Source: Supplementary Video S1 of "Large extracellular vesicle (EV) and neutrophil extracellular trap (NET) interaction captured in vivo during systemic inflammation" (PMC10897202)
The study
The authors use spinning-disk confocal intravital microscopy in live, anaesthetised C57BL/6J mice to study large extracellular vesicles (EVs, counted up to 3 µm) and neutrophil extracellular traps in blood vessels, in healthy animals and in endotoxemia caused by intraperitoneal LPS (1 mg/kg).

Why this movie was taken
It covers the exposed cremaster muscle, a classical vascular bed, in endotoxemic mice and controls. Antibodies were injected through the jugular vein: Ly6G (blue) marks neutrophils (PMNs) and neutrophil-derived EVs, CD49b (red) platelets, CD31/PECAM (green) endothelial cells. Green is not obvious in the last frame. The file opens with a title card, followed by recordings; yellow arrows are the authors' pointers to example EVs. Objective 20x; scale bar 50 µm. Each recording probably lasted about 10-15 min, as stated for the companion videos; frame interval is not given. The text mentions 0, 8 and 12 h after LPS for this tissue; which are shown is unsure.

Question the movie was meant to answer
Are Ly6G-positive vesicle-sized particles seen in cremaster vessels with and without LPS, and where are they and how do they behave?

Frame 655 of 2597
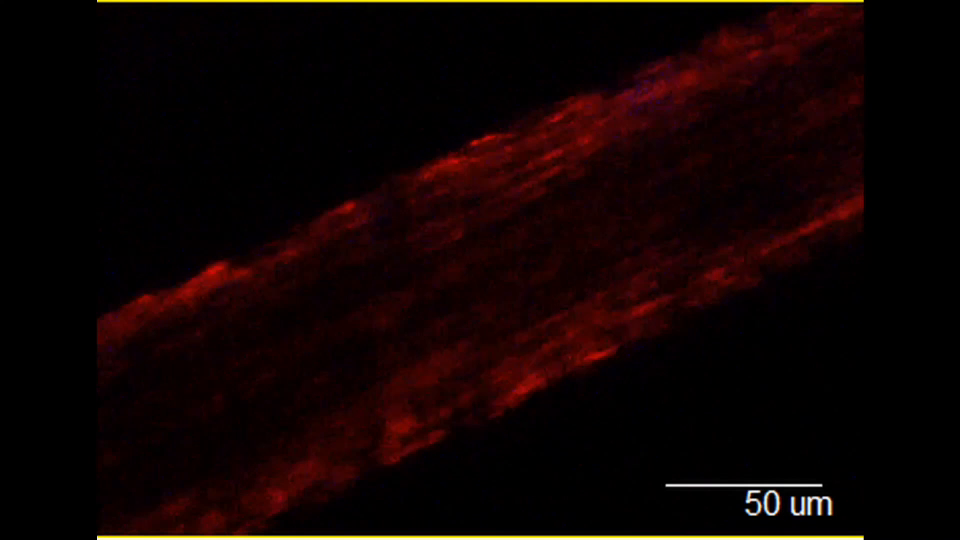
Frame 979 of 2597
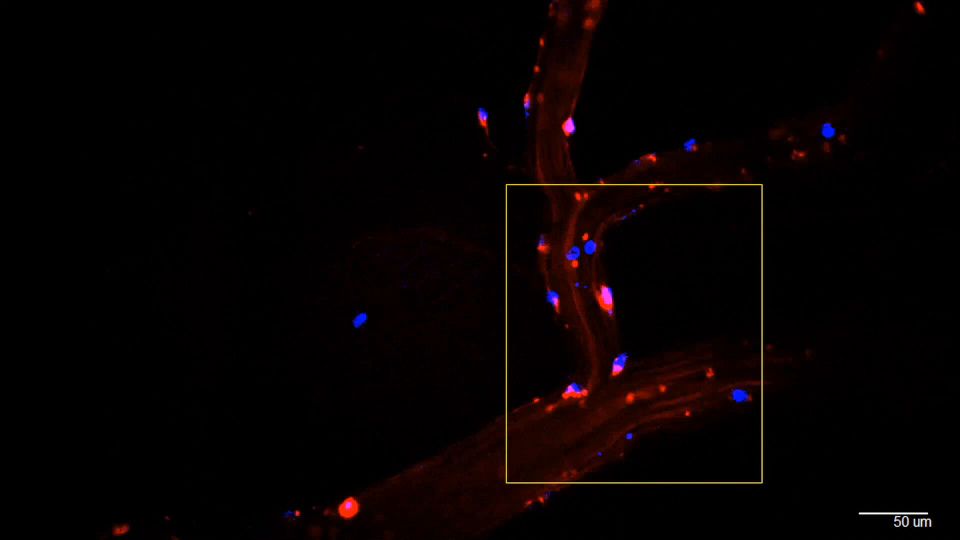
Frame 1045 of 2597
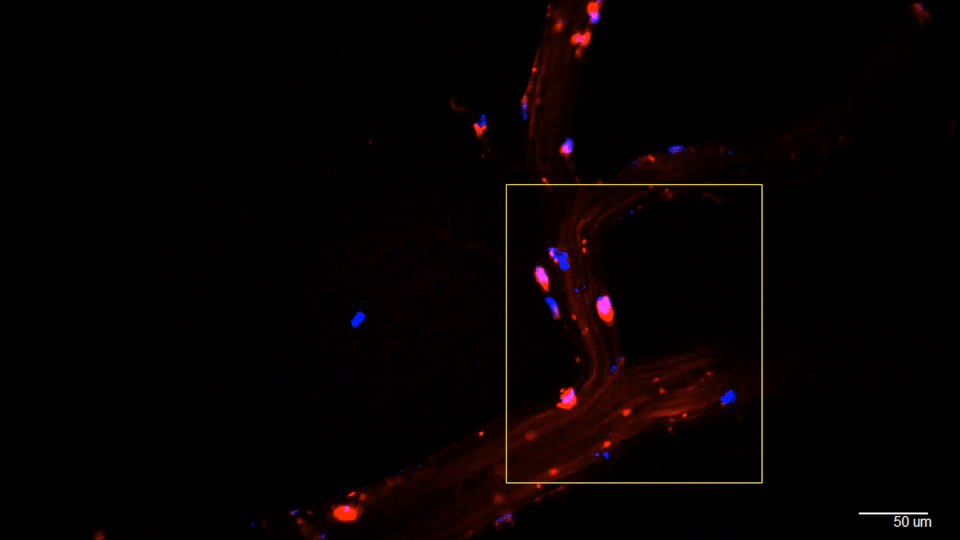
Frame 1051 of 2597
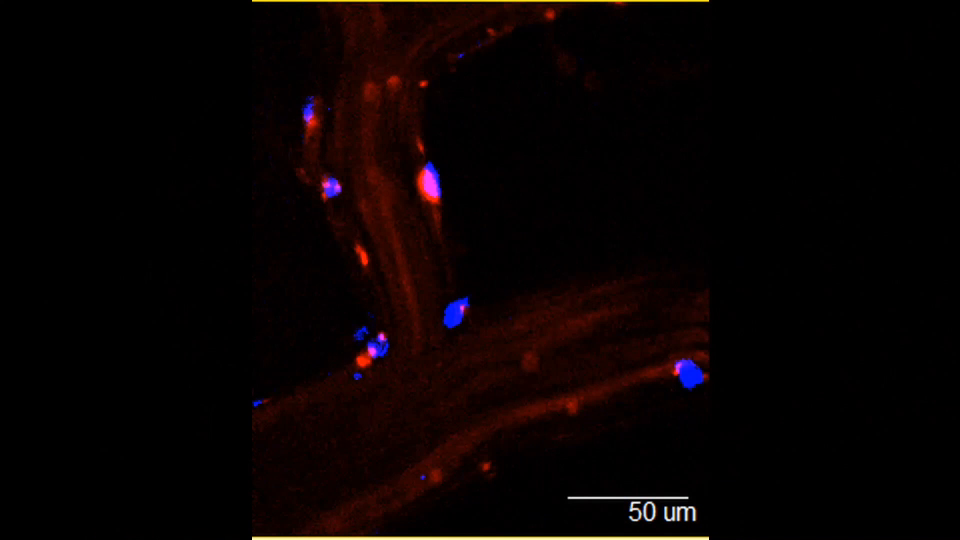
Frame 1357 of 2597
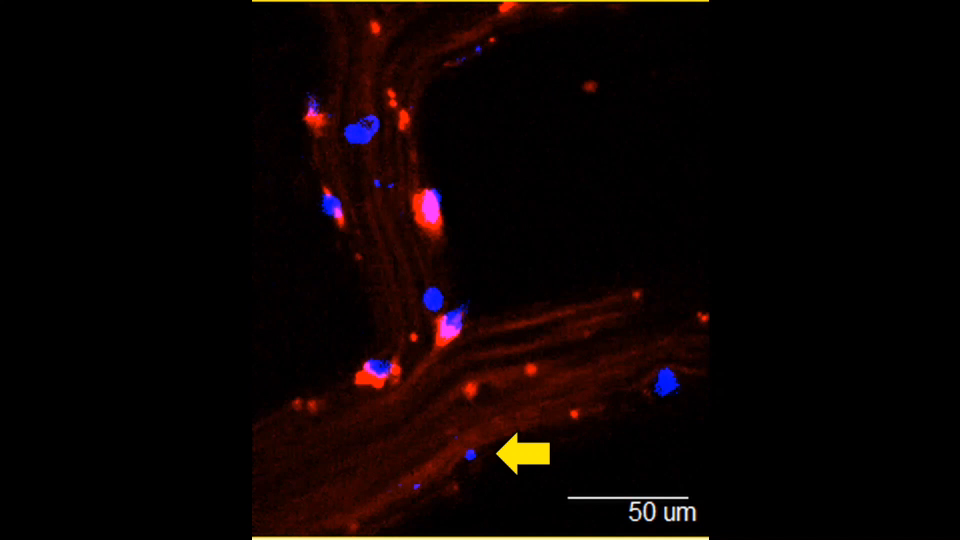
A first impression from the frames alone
A platelet-capped neutrophil disappears soon after a rolling neutrophil reaches it, leaving Ly6G fragments at its tail. Seen: the enlarged replay shows this cell with a persistent speckled Ly6G spike on one side and a growing CD49b cap on the opposite side; a rolling neutrophil touches it at 1357. Later in the overview (1037, 1045) the cell body is gone, small Ly6G pieces remain where the spike lay, and neighbours stay sharp. Inference: platelet-cap drag and/or the collision could have pulled the cell off while its anchored tail stayed, which would turn an adherent cell into wall-held vesicles. The break itself is not resolved, so escape from the focal plane remains possible.

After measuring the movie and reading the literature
Departing neutrophil leaves pieces stuck to vessel wall
In one inflamed muscle venule, a single firmly stuck white blood cell coated with platelets vanishes between two sampled frames and small pieces carrying its surface label remain on the wall, although the authors report seeing no such release in this tissue.

The first reader's observation holds for one cell. In the 8 h cremaster recording a neutrophil sits where a side venule joins a larger one. It has a blue spike pointing upstream and a CD49b cap growing on its downstream side, from 3 px to about 205 px. Between sampled frames 1011 and 1016 body and cap vanish. Ly6G area falls from 156 to 35 px and then stays at 25-32 px to the end of the clip, apart from 1021 when another cell passes.

The limits come first. Frames 1012-1015 are not available, so the break is unseen. No movement of the body before the loss can be resolved: relative to three neighbours it shifted 0.2, 1.3 and 2.8 um, while those neighbours scatter against each other by 0.8-1.75 um. There is no z-stack or membrane dye, and the wall beneath the cell was never seen bare.

The residue is sharp and immobile. Dim pieces lie where the spike had been. The brighter piece lies about 1.8 um from the former body centre, so 'fragments at its tail' is only half right: most of the label is at the footprint. That also leaves room for material on which the cell had merely settled.

Loss of focus is a weaker explanation. Five other cells keep their edges with one small dip, another neutrophil crosses the spot in focus at 1021, and a cell in Video S2 that blurs before vanishing looks different. Residue is not the rule: of 7 departures checked by eye, 1 clearly left pieces, 1 was ambiguous and 5 left none.

The causes proposed are not supported. The contact is at overview frame 991, four to five sampled frames before the loss. Platelet drag remains possible, but of about six capped wall neutrophils one was lost, and two neighbours with larger CD49b areas stayed.

The source paper says EV release was seen in real time in liver but not in cremaster. Neither Supplementary Fig. S5 nor Fig. 2c shows such an event, and the enlarged replay ends just before it. If the pieces are vesicles, this is one probable missed example. The kind of process is known: tethers of rolling neutrophils break and stay behind, uropods detach as trails, and the authors show liver release. What is left as new is a setting, one stationary platelet-capped cell in endotoxemic muscle, and not a mechanism.

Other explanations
1. Left the focal plane or crossed the wall, still joined (about 10%). For: single plane; one of five neighbours has a slightly softer edge at 1016. Against: no blur or fade at the sampled frames, unlike the S2 cell at 3109-3116; another neutrophil in focus at the spot at 1021.

2. Label already on the wall (or another cell's piece) on which the cell sat (about 15%). For: other wall-held dots in this field; spike present at first frame; brighter piece directly under the body; no stretching seen. Against: dots lie on the cell's own axis, continuous with its spike.

3. Collision as direct trigger (about 5%). Against: contact at 991, cell still there at 1011, and no displacement relative to neighbours beyond scatter.

4. Platelet-cap drag as main cause (about 10%; compatible with the main explanation). For: cap grew and lies downstream. Against: by eye, of about 6 capped wall neutrophils in the field 1 was lost; two measured neighbours with CD49b areas up to 337 and 282 px stayed.

5. Frame persistence or compression (<2%): residue lasts 7 sampled frames; 5 departures leave none.

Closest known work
Nearest opened: PMC8230032, review of neutrophil tethers. Same: flow-loaded neutrophils break off pieces that stay behind (ENDS; it cites Marki 2021, not opened). Differs: rolling cells and thin tethers; here one stationary platelet-capped cell with residue under the body.

PMC7806483 (opened), neutrophil-derived trails: elongated uropods detach on the substrate; cites Hyun 2012 and Lim 2015 (not opened). Differs: migration, no loss into flow, no platelets.

PMC10431918 (keyword opening; abstract), uropod detachment of extravasating neutrophils: related, no residue passage found.

PMC13694715 (abstract) and PMC11251984 (abstract): related uropod de-adhesion and neutrophil migrasomes.

PMC10897202 (source, opened): liver release. Searches on platelet-loaded neutrophils leaving remnants found no match.

Left as new: one example in endotoxemic cremaster from a firmly adherent, platelet-capped cell, where the source reports none.

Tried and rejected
Withdrawn from my first draft: a 1-2 um downstream slide before loss with a fixed tail tip. It rested on one reference cell; neighbours moved similarly and the tip moved too. Frame-by-frame view of the break: impossible. First kymograph misplaced its reference. Automatic search for vanishing stationary cells gave many false hits, so the 7 departures are a hand-checked sample, not a rate; some were brief stops, uncapped, and S2 has no platelet stain. Collision as immediate trigger: rejected on timing. Cap size as sufficient cause: rejected. The CD49b series for a fourth cell (K) was dropped because the window switched cells. Time not in seconds: interval not found.

